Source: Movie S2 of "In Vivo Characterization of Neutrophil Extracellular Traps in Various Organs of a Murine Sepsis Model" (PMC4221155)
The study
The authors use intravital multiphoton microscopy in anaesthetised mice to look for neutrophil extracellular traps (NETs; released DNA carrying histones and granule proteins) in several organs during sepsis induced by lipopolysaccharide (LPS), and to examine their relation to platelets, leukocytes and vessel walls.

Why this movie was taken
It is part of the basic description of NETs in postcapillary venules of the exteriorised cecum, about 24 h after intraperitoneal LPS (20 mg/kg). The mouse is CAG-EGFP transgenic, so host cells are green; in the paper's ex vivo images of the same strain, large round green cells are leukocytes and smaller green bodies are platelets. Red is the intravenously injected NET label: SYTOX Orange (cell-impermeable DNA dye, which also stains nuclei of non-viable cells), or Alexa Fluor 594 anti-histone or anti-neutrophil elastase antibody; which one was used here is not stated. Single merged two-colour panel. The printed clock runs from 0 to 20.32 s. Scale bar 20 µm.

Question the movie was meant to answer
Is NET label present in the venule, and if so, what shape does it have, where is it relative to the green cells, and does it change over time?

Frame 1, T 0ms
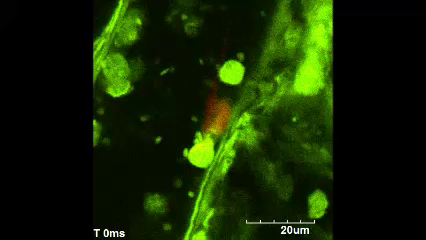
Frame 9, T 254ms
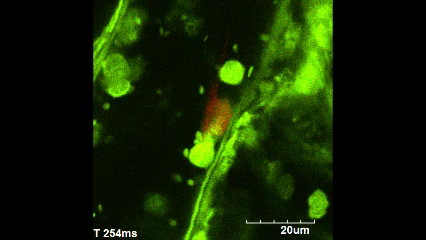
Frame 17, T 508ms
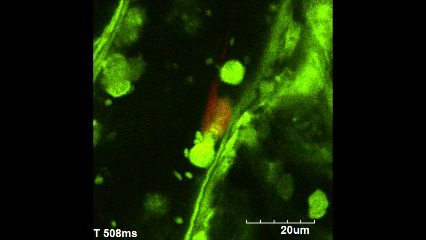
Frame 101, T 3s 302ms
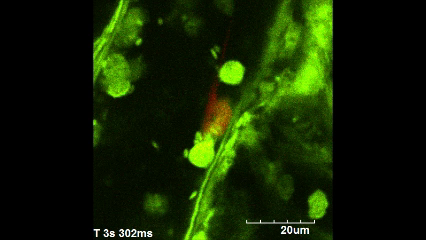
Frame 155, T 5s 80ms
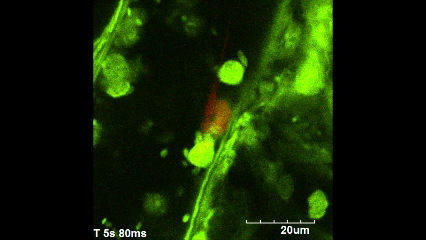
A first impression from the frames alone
A leukocyte holds station in the lumen beside a NET strand, with an EGFP link crossing the strand to a persistent knob. Seen: the leukocyte shows no wall contact in this plane and stays within about 0.5 µm for 20 s while platelets pass. The strand runs along its luminal edge. A short, faint EGFP projection crosses the strand to a platelet-sized knob that is present from early on to the end. Established: neutrophils in flow can make membrane tethers and slings, and NETs can bind leukocytes and platelets. Inference: the strand, or a leukocyte-strand-platelet bridge, may hold the cell in the stream, so a NET would act as a mooring line for leukocytes away from endothelium. Against this, two blurred cells also hold station in the lumen with no visible label, so adhesion to the vessel wall above or below is at least as likely.

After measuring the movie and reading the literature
White cell beside NET strand probably rests on wall
One white blood cell that seems to hang in the stream beside a strand labelled as neutrophil-trap material stays put for 20 seconds, but a small focus wobble reveals a sloping vessel wall next to it, so ordinary sticking to the wall is a more likely explanation than mooring by the strand, although the contact itself was not seen.

Neither test that would decide the matter, a z-stack or removal of the strand, is available. What follows rests on one cell in one movie.

In a septic mouse's cecal venule a round green leukocyte appears to float beside a red strand streaming from a labelled cell near the wall. The first reader asked whether the strand moors it.

The basic sighting is sound. Over 81 distinct frames the 7.4 µm cell moves less than 0.9 µm while platelets pass at about 28 µm/s. A spike on its luminal side points to a dim, platelet-sized knob present in 81/81 frames. In projection it crosses the strand's line; the knob's identity is unknown.

The claim that the cell lacks wall contact in this plane is doubtful. Wall haze begins about 1.2 µm from the cell and, at its lower right, never falls to lumen level, though the gap is darker higher up. An accidental focus shift at 6-8.5 s is a crude depth probe. Cell rim, haze, strand, knob and a blurred unlabelled cell dim together, and the wall edge beside the cell retreats by 0.75-1.5 µm. The wall here is therefore oblique and may meet the cell above or below the plane. Contact is inferred, not seen.

Mooring gains no specific support. Cell and strand share slow sideways drift (r 0.86-0.88), but a distant unlabelled cell shares it equally (r 0.90). With slow trends removed, cell and strand correlate at 0.1-0.2, cell and wall tissue at 0.63. When the strand swings near 19 s, its top by 0.42 µm, the cell moves 0.04 µm. Against my reading, partial correlations of cell and strand remain 0.48-0.83, strand and cell share a depth range, platelets pass beside the cell, and strand tracking is noisy. The knob lies downstream, the wrong side for a load-bearing tether (inference). Drag of about 2 pN (my estimate) does not discriminate.

In two of five other movies, S1 and S6, one round leukocyte each holds station away from the side walls with no strand seen beside it (64/64 and 72/72 frames, position SD 0.2-0.4 µm). Holding station in mid-image therefore does not require a visible NET.

The paper shows this field as Figure 1A-vi and does not mention the round cell. It counts 14.6 leukocyte-endothelial interactions per field against 4.4 NETs. Its DNase figure does not assess release of neighbours. Cell adhesion to NETs is known in vitro, as are load-bearing membrane tethers. I found no report of mooring by a NET strand; this movie does not supply one. A wall-adherent leukocyte beside a NET tail is preferred at about 85%.

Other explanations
1. NET strand as sole mooring line: about 4%. For: cell and strand touch in projection; raw x correlation 0.86-0.88; 0.83, 0.61 and 0.48 after removing wall edge, blurred cell or time. Against: high-passed correlation 0.10-0.20 and frame-to-frame 0.01-0.21 (same measures: cell against upper wall tissue 0.63 and 0.54); at 18.5-20 s the strand shifts -0.17 µm (top -0.42 µm) and the cell -0.04 µm; unlabelled cells elsewhere hold station. Strand tracking is noisy, so these results do not exclude loose coupling.
2. Wall-adherent cell that also sticks to the strand: about 10% (within the 85%). Fits the shared slow drift; load sharing not testable.
3. Leukocyte-strand-platelet bridge bears load: about 2%. The knob lies on the luminal, downstream side; a load-bearing tether should lie upstream (inference). A bound platelet, a protrusion or an out-of-focus bleb would fit; identity untested.
4. Other or undetermined, e.g. adhesion through unlabelled tethers: about 9%.
5. Repeat frames or drift faking a stationary cell: rejected; lateral wall range 0.10-0.16 µm and platelets move between distinct frames.
Force is neutral: at about 25 µm/s Stokes drag is roughly 2 pN (my estimate), so wall bonds or a strand could hold the cell.

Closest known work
Nearest opened: PMC4221155 (source): same movie; linear NET anchored to a leukocyte, frequent leukocyte-endothelial adhesion, NET-leukocyte-platelet aggregates. Differs: no mooring claim and the round cell is not discussed.
PMC5293257 (opened, passages): K562 cells adhere to NETs through alpha5beta1 and alphavbeta3 integrins and fibronectin; proposes NETs as binding sites for neutrophils and platelets. Differs: plate assays.
PMC4928115 (opened, passages): neutrophils rolling on P-selectin at 6-10 dyn/cm2 have load-bearing tethers of 1-30 µm. Differs: membrane tethers to substrate, far higher shear.
PMC10897202 (abstract only, not opened): extracellular vesicles and NETs in endotoxaemic mouse vessels. Differs: vesicles.
Searches 28-32 and 38 gave no paper showing a NET strand mooring a leukocyte off the wall; this is a limited search. Left as new: nothing demonstrated; only the untested idea and the undescribed knob.

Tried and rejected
- Strand-cell co-motion as evidence of coupling: raw r = 0.86-0.88, but the remote unlabelled cell gives 0.90 with the round cell, and fast correlation is 0.1-0.2. It was not wholly removed by partial correlation (0.48-0.83).
- Knob as time-averaged platelet traffic: rejected, 81/81 frames.
- Flow estimates from the middle and top lumen: discarded.
- Template tracking gave invalid values in S1; replaced by centroid tracking.
- S5 was unsuitable as a control (field moves by large steps); S9 has strong scan striping. S8 was only viewed.

